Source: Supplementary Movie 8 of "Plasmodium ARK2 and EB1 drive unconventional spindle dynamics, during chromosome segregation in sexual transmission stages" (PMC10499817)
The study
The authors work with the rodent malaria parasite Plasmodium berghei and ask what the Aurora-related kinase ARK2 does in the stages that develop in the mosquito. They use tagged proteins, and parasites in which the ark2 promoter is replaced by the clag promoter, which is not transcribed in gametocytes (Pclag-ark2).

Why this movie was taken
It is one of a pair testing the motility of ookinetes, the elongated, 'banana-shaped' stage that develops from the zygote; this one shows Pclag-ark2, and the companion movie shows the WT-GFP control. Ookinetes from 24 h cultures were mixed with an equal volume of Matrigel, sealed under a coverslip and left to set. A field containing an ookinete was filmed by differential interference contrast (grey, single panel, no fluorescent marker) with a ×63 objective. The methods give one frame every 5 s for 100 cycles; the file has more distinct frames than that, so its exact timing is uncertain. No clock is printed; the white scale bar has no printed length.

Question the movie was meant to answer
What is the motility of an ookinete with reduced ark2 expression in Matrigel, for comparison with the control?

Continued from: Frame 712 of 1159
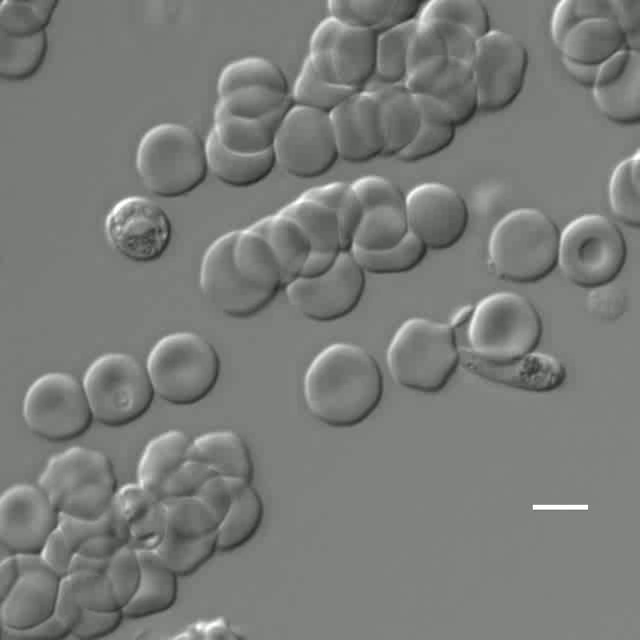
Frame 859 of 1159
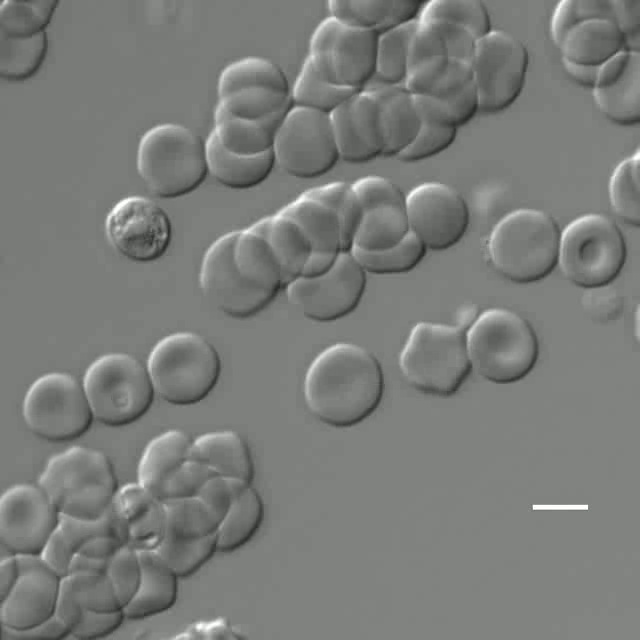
The ookinete glides out of the field into cell-free gel, so it ends without a red cell to push or steer against. Its granular front leaves first. The tapered rear follows by at least two and a half red-cell diameters, with a slower spell midway, and then it too is gone. While its rear is still tucked under the rounder red cell, its free front half arches into the open gel; the body straightens as the rear draws clear. The front bends where it touches no neighbour, so its curve is at least partly its own, which fits a curved cell rolling on a corkscrew path, though active flexing, or leverage on the rear by the red cell, could look the same.

The rounder red cell sinks about a quarter of a diameter into the vacated track, while its crenated neighbour moves toward it and regains its sharper points. They settle about when the rear leaves, as elastic recoil would predict. The small body stays with them, so it was probably debris or shed material rather than part of the parasite.

An edge now enters at the field margin near the exit; it could be the ookinete curving back, but too little shows to identify it. Reduced ARK2 clearly allows sustained gliding; whether its speed is normal still needs the control.

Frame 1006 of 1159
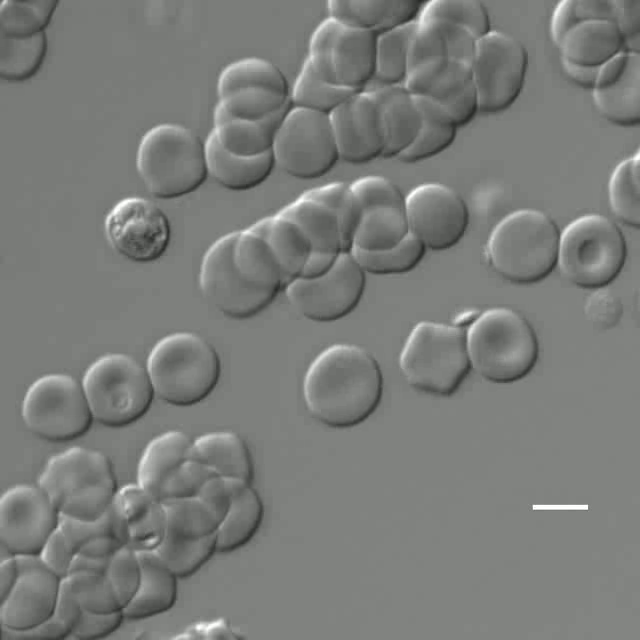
The ookinete stays out of view, or nearly so, and this interval says little more about its motor. The edge I thought might be it curving back soon withdraws; it could have been the parasite's flank on an outward arc, but it never shows enough to identify. Later a small granular fleck slides along the same stretch of the field margin. This could be a sliver of the parasite still moving just outside, or merely a loose particle.

What remains is a largely passive, settled gel. The crenated red cell and its rounder neighbour keep their contact and shapes, so their recoil is complete, and the rows, clumps and round parasite hold their arrangement. This supports the view that the earlier displacements were driven by the ookinete.

In the gap between those two cells, the small body still moves: it narrows upright, then tips over into a sharp, flattened profile lying across the gap. With the ookinete gone, this is probably thermal tumbling or slow settling of a loosely held disc, such as a platelet or cell fragment, in the loosened track. A slight focus change could add sharpness, but not the turn.

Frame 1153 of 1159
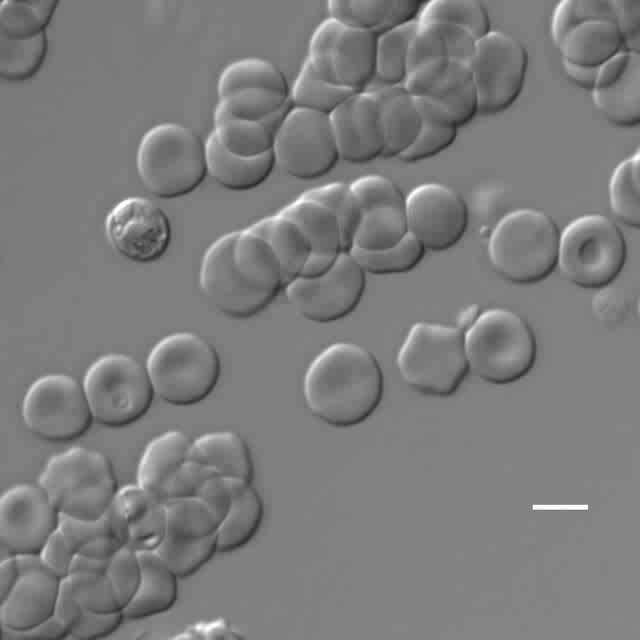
The ookinete cannot be identified in view, so what can be followed here is passive motion. Early in the interval a faint edge, about a third of a red-cell diameter tall, reappears at the field margin near the parasite's exit and stays there almost fixed. It could be the ookinete lying just outside, now nearly still, or another cell or debris; too little shows to tell. The rows, clumps and round parasite keep their arrangement, and the crenated red cell and its rounder neighbour stay in contact, shifting together by only a few per cent of a diameter. Without an ookinete gliding between them, nothing here pushes cells apart, which again credits the earlier displacements to the parasite's motor.

The small body in the gap first stays flat, then tips back upright and broadens. This reversal favours thermal tumbling of a loosely held disc over the slow settling I had allowed. A tiny granule at the margin of the nearer cell of the pair that the parasite dented wanders down, up, down and up again, ending slightly clear of the membrane but close by, as a loosely tethered particle might.

The movie therefore shows that an ookinete with reduced ARK2 can glide, turn and push past cells; whether it does so at normal speed needs the control.

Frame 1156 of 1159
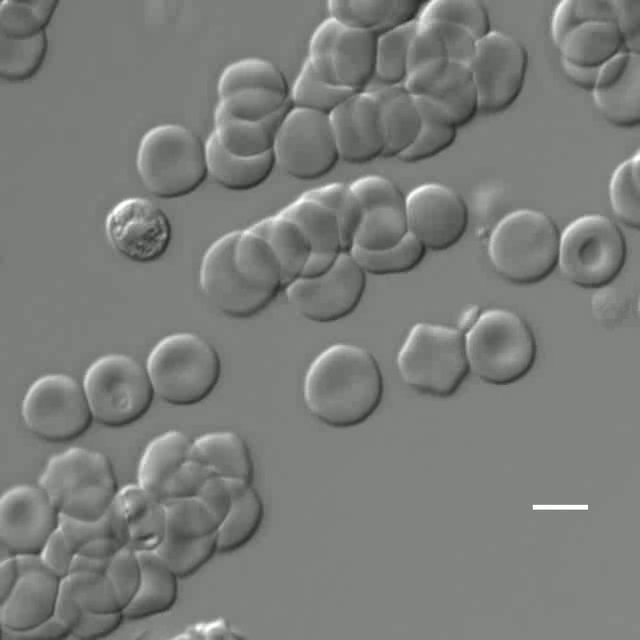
The ookinete has not come back into the field, and the system shows almost no change over these three frames, so nothing new is learned about its motor. The unidentified edge at the margin near its exit is still there and does not advance. The red cells keep their arrangement and contacts, including the crenated cell and its rounder neighbour, and show no measurable shift. With no parasite pulling through it, the gel holds them at rest.

Only the smallest objects still fluctuate. The body in the gap stays upright and narrows slightly, and the tiny granule beside the pair that the parasite dented turns fainter and less sharp while neighbouring cell edges stay crisp, so it has probably bobbed through the focal plane. Both fit the thermal motion of loosely held particles suggested earlier. The round parasite stays in place; slight differences in its internal texture are too small to read as development.

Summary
The ookinete moves by gliding. From other work, a pellicular actin-myosin motor drives secreted adhesins rearward, while subpellicular microtubules hold the cell's curved shape. The clock is uncertain, so times here are frame numbers; the file holds about 200 distinct images, each repeated for about six frames. The Pclag-ark2 ookinete changed posture from the start, probably by rolling. From about frame 19 its broad, granular end crept forward and gathered pace, and by frame 112 both ends were clearly travelling, with the granular end leading, so that end is probably apical. By frame 199 its curve had reversed, as a rolling, banana-shaped cell's would. It stalled at the round parasite, pushed past it by frame 331, and drove through the red-cell clumps by frames 391–418, folding one red cell and ejecting another without visibly losing pace. It then pushed one cell aside, turned (frame 478), parted two more red cells (frame 505), slowed and pitched (frame 565), turned again (frame 712), and left the field soon after frame 800. Afterwards the displaced cells settled, which credits the earlier disturbances to the parasite. An unidentified edge appeared at the field margin near its exit, briefly around frame 859 and lastingly from about frame 1020.

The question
The movie answers this partly. An ookinete with the ark2 promoter replaced can glide directionally over roughly twelve red-cell diameters of path, turn, probably corkscrew, and push cells aside. The row of three red cells barely moves meanwhile, so drift is excluded. Strong ARK2 expression in gametocytes is therefore not needed for gliding in this cell. In the companion WT-GFP movie, an ookinete also glides with bending and pitching, and crosses about five red-cell widths of its field. Nothing there suggests that the mutant is slower, but these are single cells in different surroundings, partly moving through depth, so no speed difference can be claimed either way. If the distinct images are 5 s apart and a mouse red cell is about 6 µm, both unverified, the mutant averaged roughly 7 µm per minute, within the 5–10 µm per minute reported for ookinetes (PMC4286792). Residual ARK2 was not measured here, nor was ookinete formation efficiency.

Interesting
First, gliding seemed to build up rather than switch on: the front gained about 0.06, 0.15, 0.18 and 0.4 of a red-cell diameter over frames 13–31, 31–55, 55–82 and 82–112, while the body rolled or flexed. Adhesion may have become productive gradually, or the front may have been held by the gel. Confidence is moderate for the acceleration and low for its cause, since tilt changes the projected length. Three-dimensional imaging with a pellicle marker and a one-sided landmark would separate rolling from flexing.

Second, its thrust folded one red cell around its front and ejected another (frames 391–418), and the displaced red cells did not all return (frame 1156). The ejected cell moved in growing steps while the parasite's steps stayed much more even, as if elastic load were released among the red cells. The mechanical interaction is clear; the force is unknown. The gel probably yields as well as recoils. Embedded beads and traction-force microscopy, in both genotypes, could measure this.

Third, a red cell was drawn out toward the passing rear before rounding up (frame 391), and a small body ended beside the rear as the ookinete slid past (frame 505). Transient adhesion or rearward shedding is possible, but confidence is low because relaxation into vacated space could explain the first. Tagged CTRP and surface-bound beads would test it.

